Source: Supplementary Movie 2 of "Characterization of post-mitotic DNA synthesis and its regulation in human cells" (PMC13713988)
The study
The authors examine DNA synthesis in human cancer cells in G1, the phase after cell division, and test which proteins act in it. Several experiments deplete proteins by siRNA in cultures treated with drugs meant to keep the cells in G1.

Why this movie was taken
It is part of a check of that drug treatment, in a set of three: untreated cells, Palbociclib alone (this file), and Palbociclib plus the mitotic inhibitor colcemid. Palbociclib inhibits the kinases CDK4/6. Here U-2 OS osteosarcoma cells were kept in 1 µM Palbociclib for 72 h, without colcemid, and filmed during the final 24 h. The cells express the histone H2B fused to GFP, which labels chromatin; it is shown in grey in a single panel. Widefield imaging, 20x air objective, one image every 15 min. The printed clock runs from 00:00:00 to 24:30:00 (hours:minutes:seconds) and starts with filming, not with drug addition. Scale bar 20 µm.

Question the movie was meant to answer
How do the nuclei behave during the last day of Palbociclib treatment, and do any cells enter or complete division?

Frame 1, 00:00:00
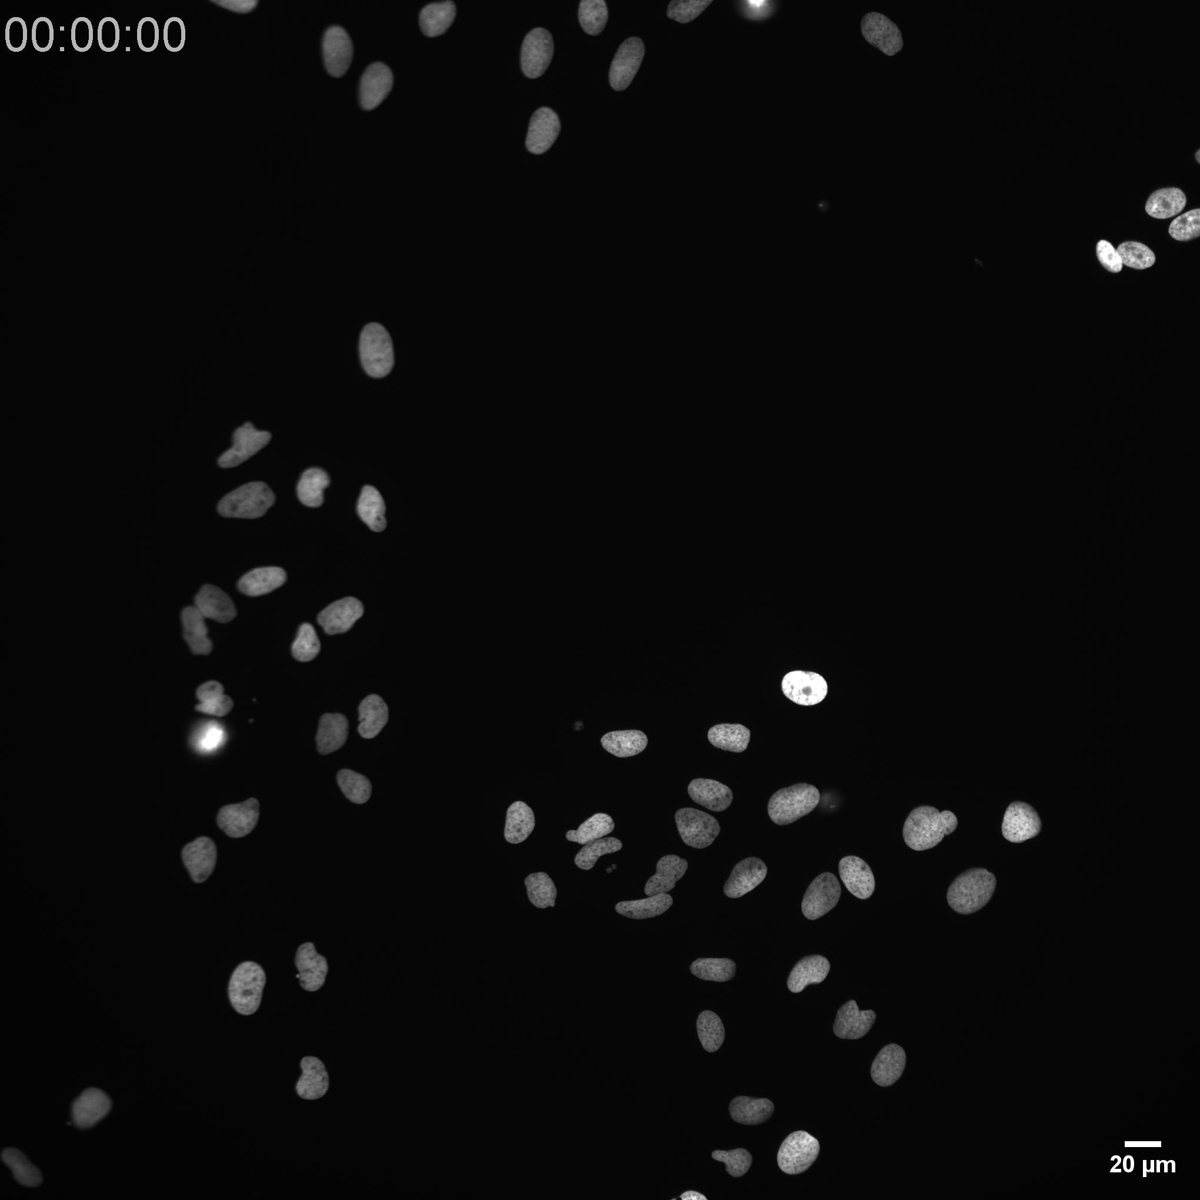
These U-2 OS cells should be held in G1 by the block on CDK4/6. Normally cyclin D-bound CDK4/6 begins phosphorylating RB, which frees E2F to switch on the genes for S phase. U-2 OS cells are known to retain RB, so Palbociclib should keep E2F restrained. A cell already past that point when the drug arrived could still finish its cycle and divide once, but filming starts roughly 48 h into treatment, so most such cells should have done so. The movie tests whether any cells escape or are late to divide, which H2B-GFP would report as chromatin condensing and then separating into two masses.

At this moment nearly every cell is in interphase: the chromatin is decondensed and finely textured, nucleoli show as dark gaps, and no metaphase plate or anaphase pair is recognisable. That fits G1 arrest but does not prove it, since H2B alone cannot separate G1 from S or G2. The brightest nucleus in the central group still has clear nucleoli, so it probably just expresses more H2B-GFP. Two compact, blurred bright bodies, one in the left-hand group and one at the top edge, are rounded cells above focus, either mitotic or dying. Several nuclei are lobed or budded, possibly from earlier segregation errors, which are common in this chromosomally unstable line.

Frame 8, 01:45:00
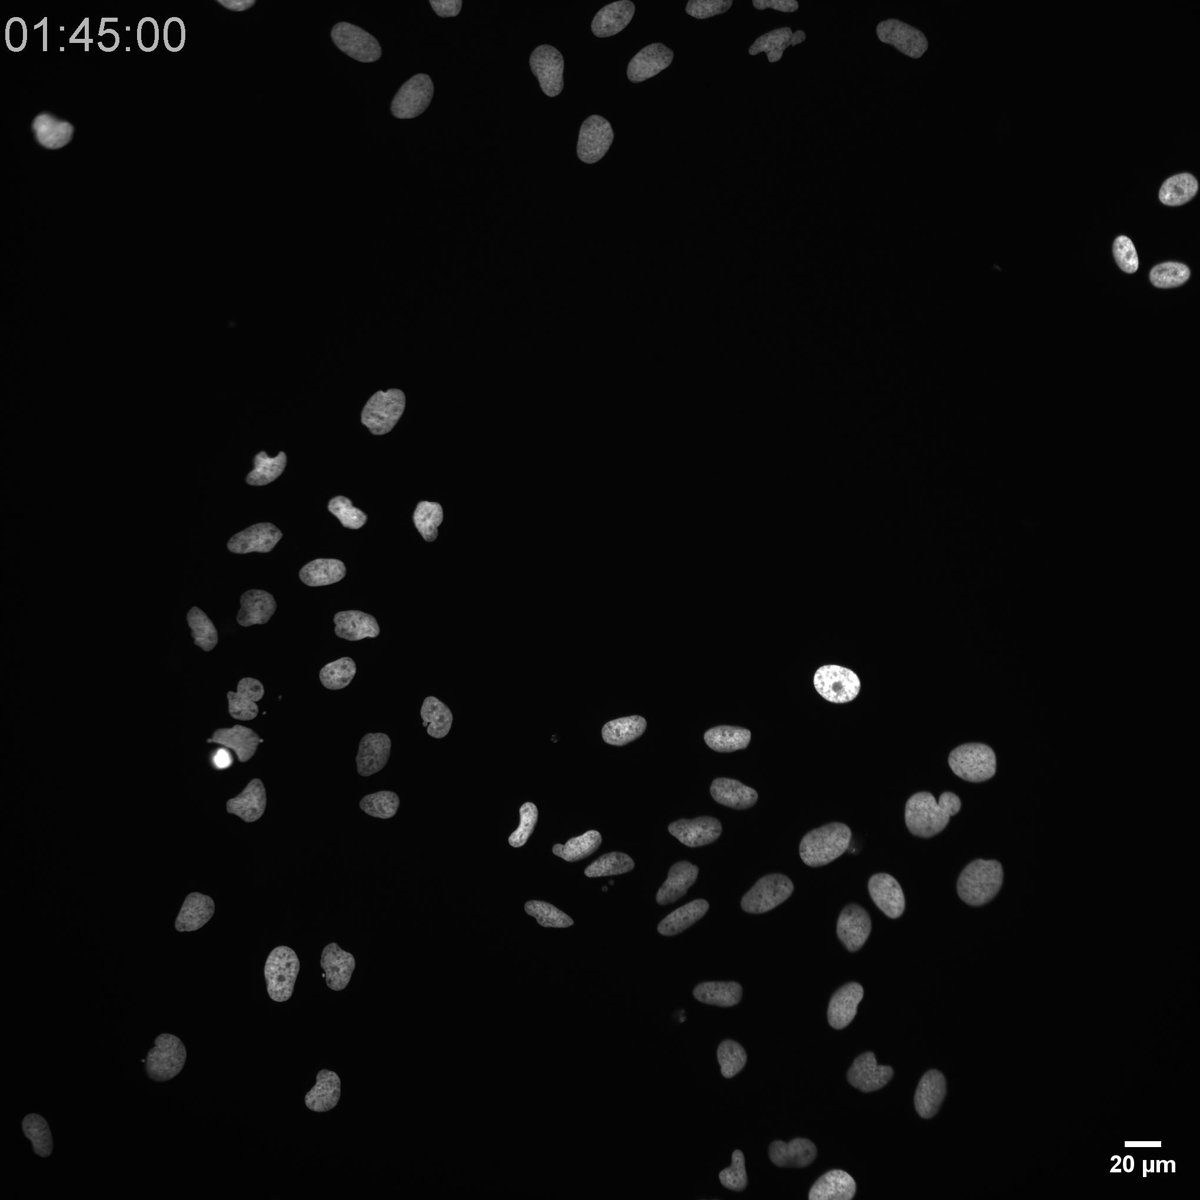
The arrest appears largely intact: the cells stay in interphase and keep crawling, carrying their nuclei past one another and bending them, while the chromatin stays decondensed. No nucleus newly condenses in 1 h 45 min. The brightest nucleus is unchanged, which supports high H2B-GFP expression rather than condensation.

The two rounded cells, however, look like mitoses that began before filming. In the left-hand group, the single bright body resolves between 00:45 and 01:00 into two touching masses at different heights. One flattens by 01:15 into a broad, spiky, decondensed nucleus, while the other remains a small, smooth, dense body beside it. Sister nuclei from a spindle tilted out of the focal plane would look like this, though two loosely attached neighbours, or one dying cell, remain possible.

At the top edge the bright body becomes a deeply lobed, decondensed nucleus by one hour, and a second appears at the border soon after. That also fits late mitotic exit, perhaps with faulty segregation, but part of the event lies outside the field. I count neither as a clear division, because no plate or anaphase was in focus.

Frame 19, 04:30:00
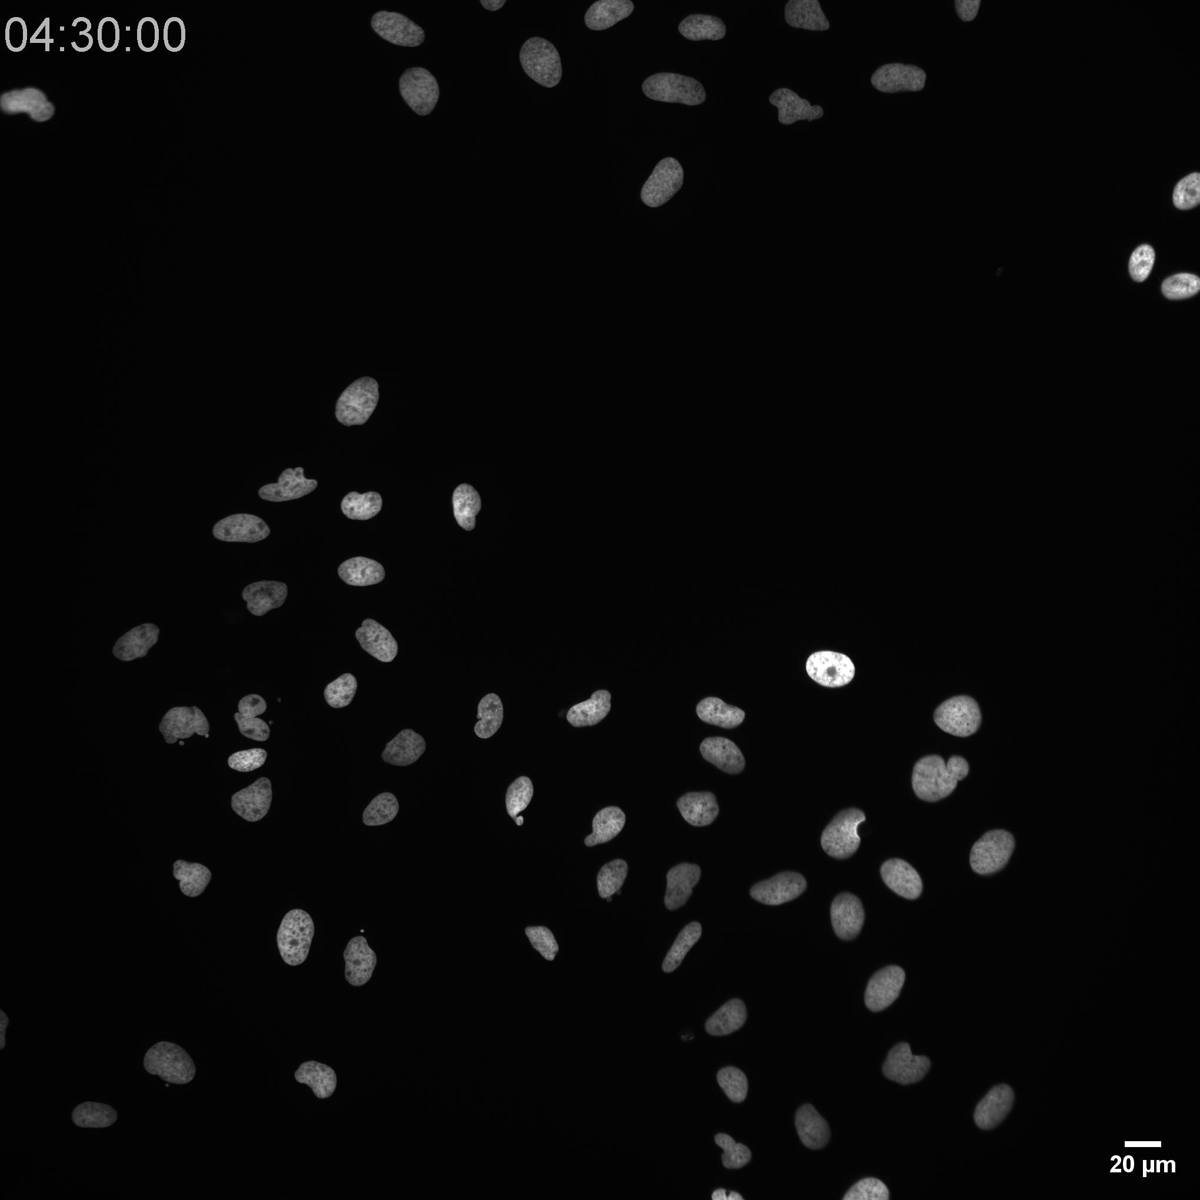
The G1 block still appears to hold: no cell newly assembles a metaphase plate or separates chromatin into two masses. In the left-hand group, the small dense body of chromatin proves alive. It elongates, dims and spreads over about two hours into an oval, finely textured interphase nucleus, which a pyknotic nucleus would not do. By 04:30 it holds nearly as much H2B-GFP as the spiky nucleus that separated from it, within about a tenth. Equal shares support sisters from a mitosis already under way when filming began, one of them slow to flatten. Because nearby nuclei carry similar amounts, this stays a probable division that began before filming, outside the count.

Cell movement keeps deforming nuclei reversibly: the leading nucleus of the upper group narrows and brightens around 03:00, then rounds out again. In the central group, one nucleus acquires a sharp notch by 02:15, lined by dense chromatin, that persists but becomes shallower. A vacuole or engulfed debris may be pressing on it. A curved nucleus nearby rounds up, leaving a small chromatin knob at its tip, a bleb or possibly a micronucleus.

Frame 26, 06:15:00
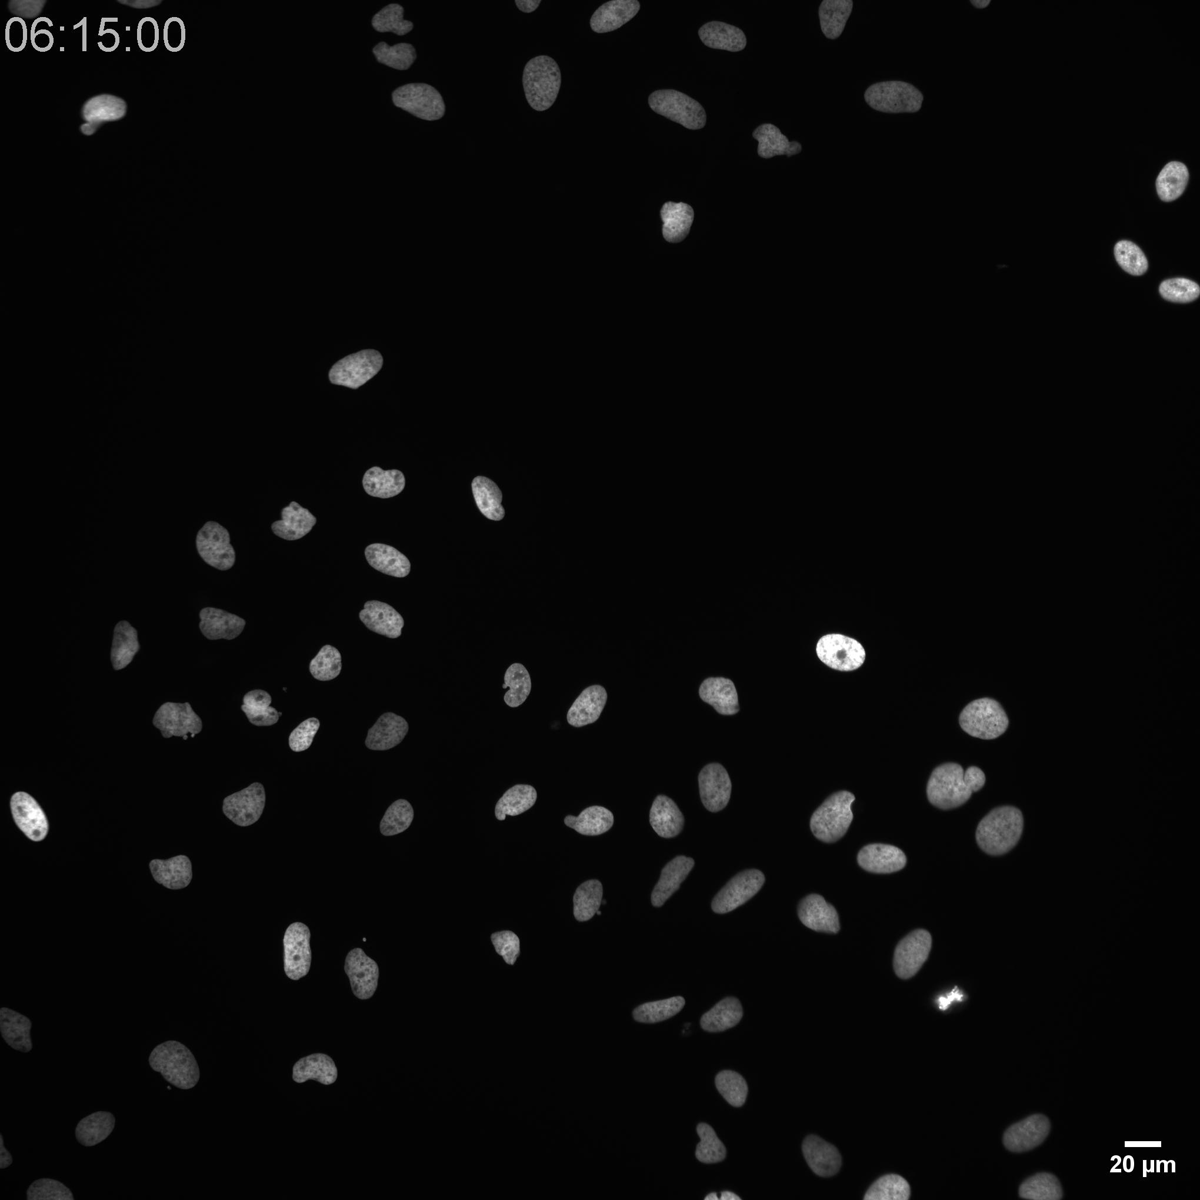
The G1 block is not complete: one cell at the top of the field divides about 53 h into treatment. Its nucleus is coarsely granular at 05:00, as in prophase, a compact jagged mass at 05:15 and two parallel chromatin masses at 05:30, an anaphase pair. By 06:00 to 06:15 these have decondensed into two dim, lobed daughter nuclei with nearly equal H2B-GFP, as an even split of the chromosomes would give. This makes late mitotic exit a likelier origin for the similar lobed nuclei seen near the top edge earlier.

A second cell is entering mitosis. The heart-shaped nucleus in the lower group turns granular at 06:00, as in prophase; by 06:15 it is gone, and dense, jagged chromatin lies nearby. This resembles prometaphase or an early metaphase, though apoptotic condensation remains possible. Either cell may have cycled slowly through S and G2 or passed the block, perhaps with cyclin E–CDK2 compensating; H2B cannot distinguish these.

The rest stay in interphase. The chromatin knob noted earlier is now a short protrusion of its nucleus, favouring a bleb over a micronucleus.

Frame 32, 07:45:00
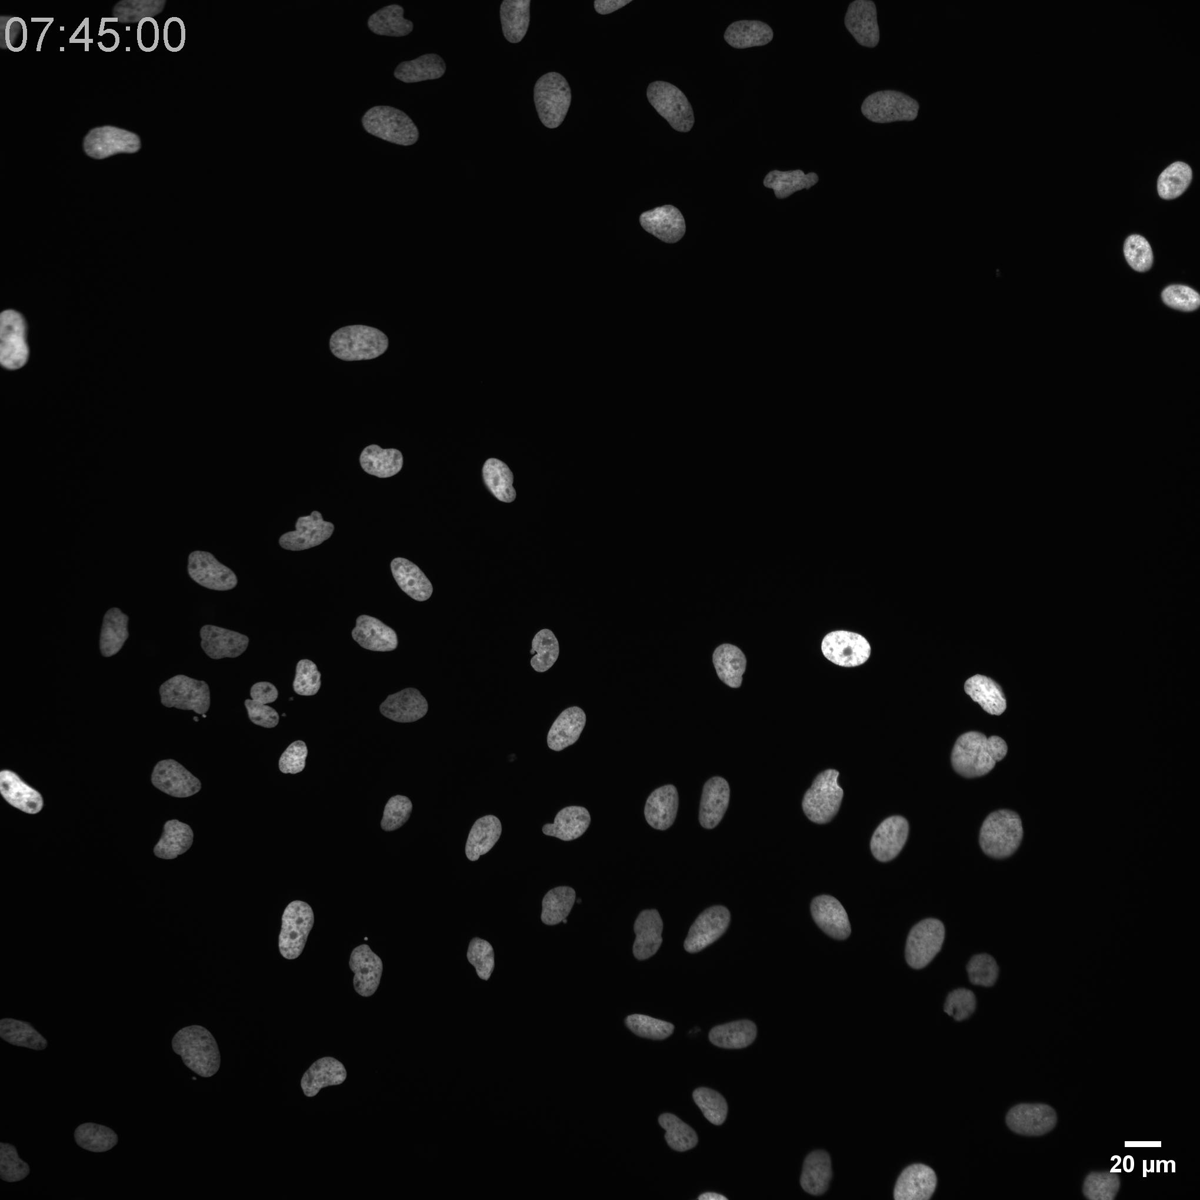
The second cell completes mitosis, making it the second clear division under Palbociclib and ruling out the apoptotic alternative. Its jagged chromatin resolves by 06:30 into two parallel plates, a clean anaphase with no visible bridge or lagging chromosome. It went from granular prophase chromatin at 06:00 to anaphase in about 30 minutes, suggesting its chromosomes attached promptly and satisfied the spindle checkpoint. Both daughters are still clumped at 07:00 and decondense by about 07:30 into small, dim nuclei. CDK4/6 inhibition thus does not block mitosis once a cell reaches it; these daughters enter G1 with the drug present and will probably arrest there. Colcemid would be expected to stop such cells before anaphase.

The first division's daughters enlarge and move apart, as spreading G1 cells do, one lengthening while its sister keeps a notch. In the left-hand group, the spiky nucleus loses its points and broadens, with two tiny chromatin dots beside it that may be micronuclei. The two-lobed nucleus near it had that shape when filming began, so no new pinching is needed to explain it. All other visible cells remain in interphase.

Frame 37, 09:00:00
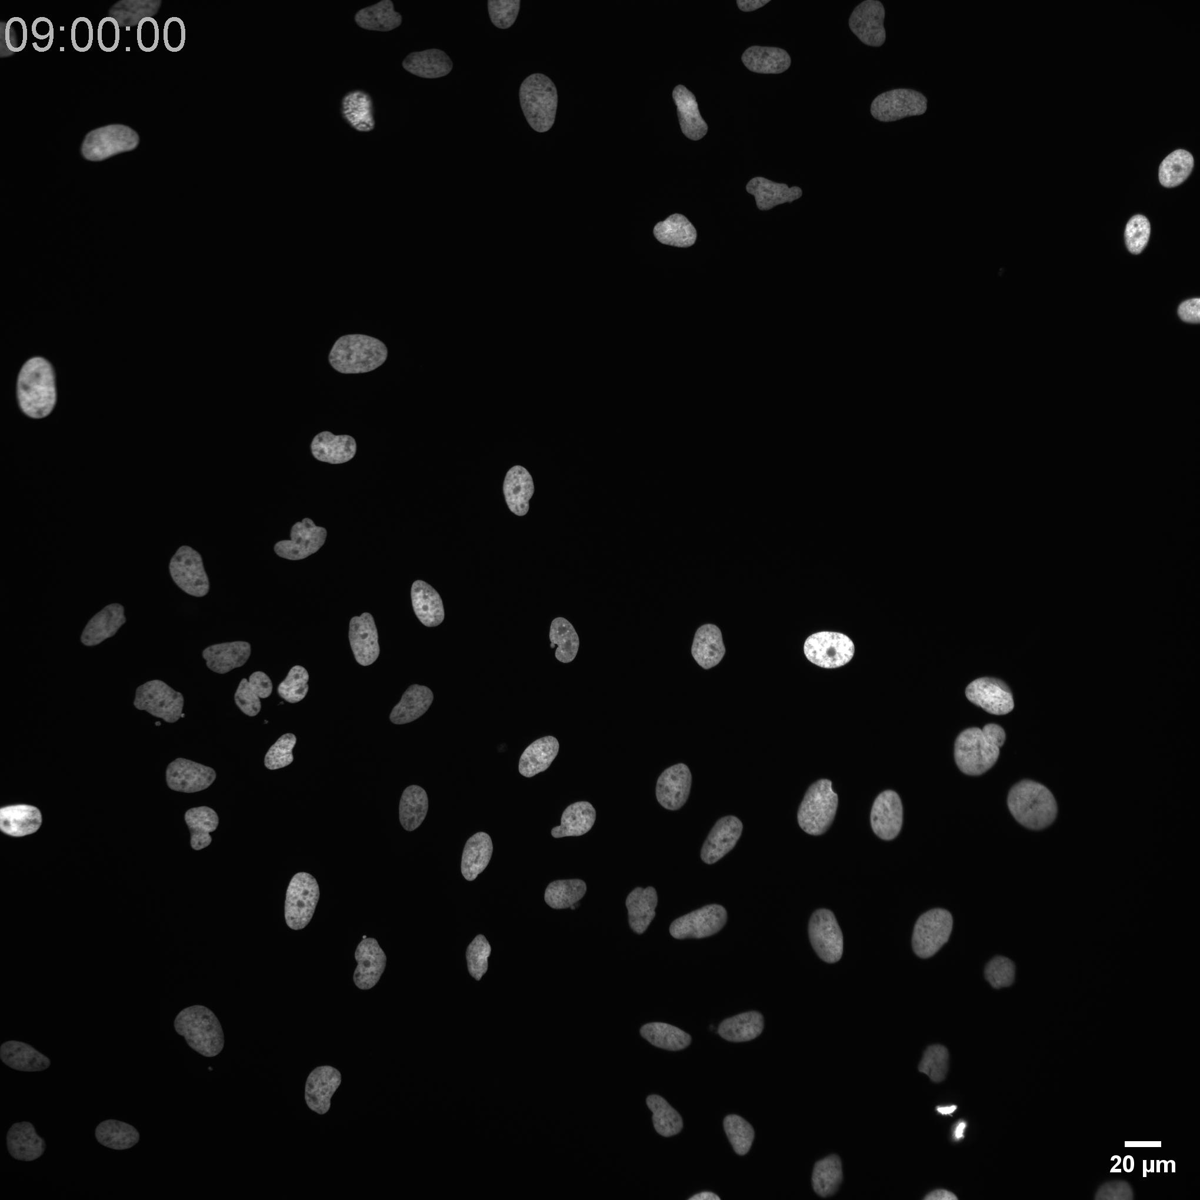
A third cell now divides under Palbociclib, about 57 h into treatment, and a fourth is entering mitosis. In the dividing cell, at the lower edge of the group, the nucleus is still in interphase at 08:15. Its chromatin is coarsely granular by 08:30, as in prophase, then forms a dense metaphase plate at 08:45 and separates into two compact anaphase masses at 09:00. This quick, clean passage again points to a working spindle and a promptly satisfied checkpoint. In the upper group, another nucleus is finely granular from about 08:15, then shrinks and brightens by 09:00 into densely packed threads and clumps. That gradual change into threads is late prophase rather than apoptosis.

Divisions this late make a simple finish of cycles already under way at drug addition less likely, so some cells have probably escaped the G1 block. Still, most of the roughly 70 visible nuclei remain in interphase. The second division's daughters move apart with decondensed chromatin, and the lobed nucleus on the left has not condensed.

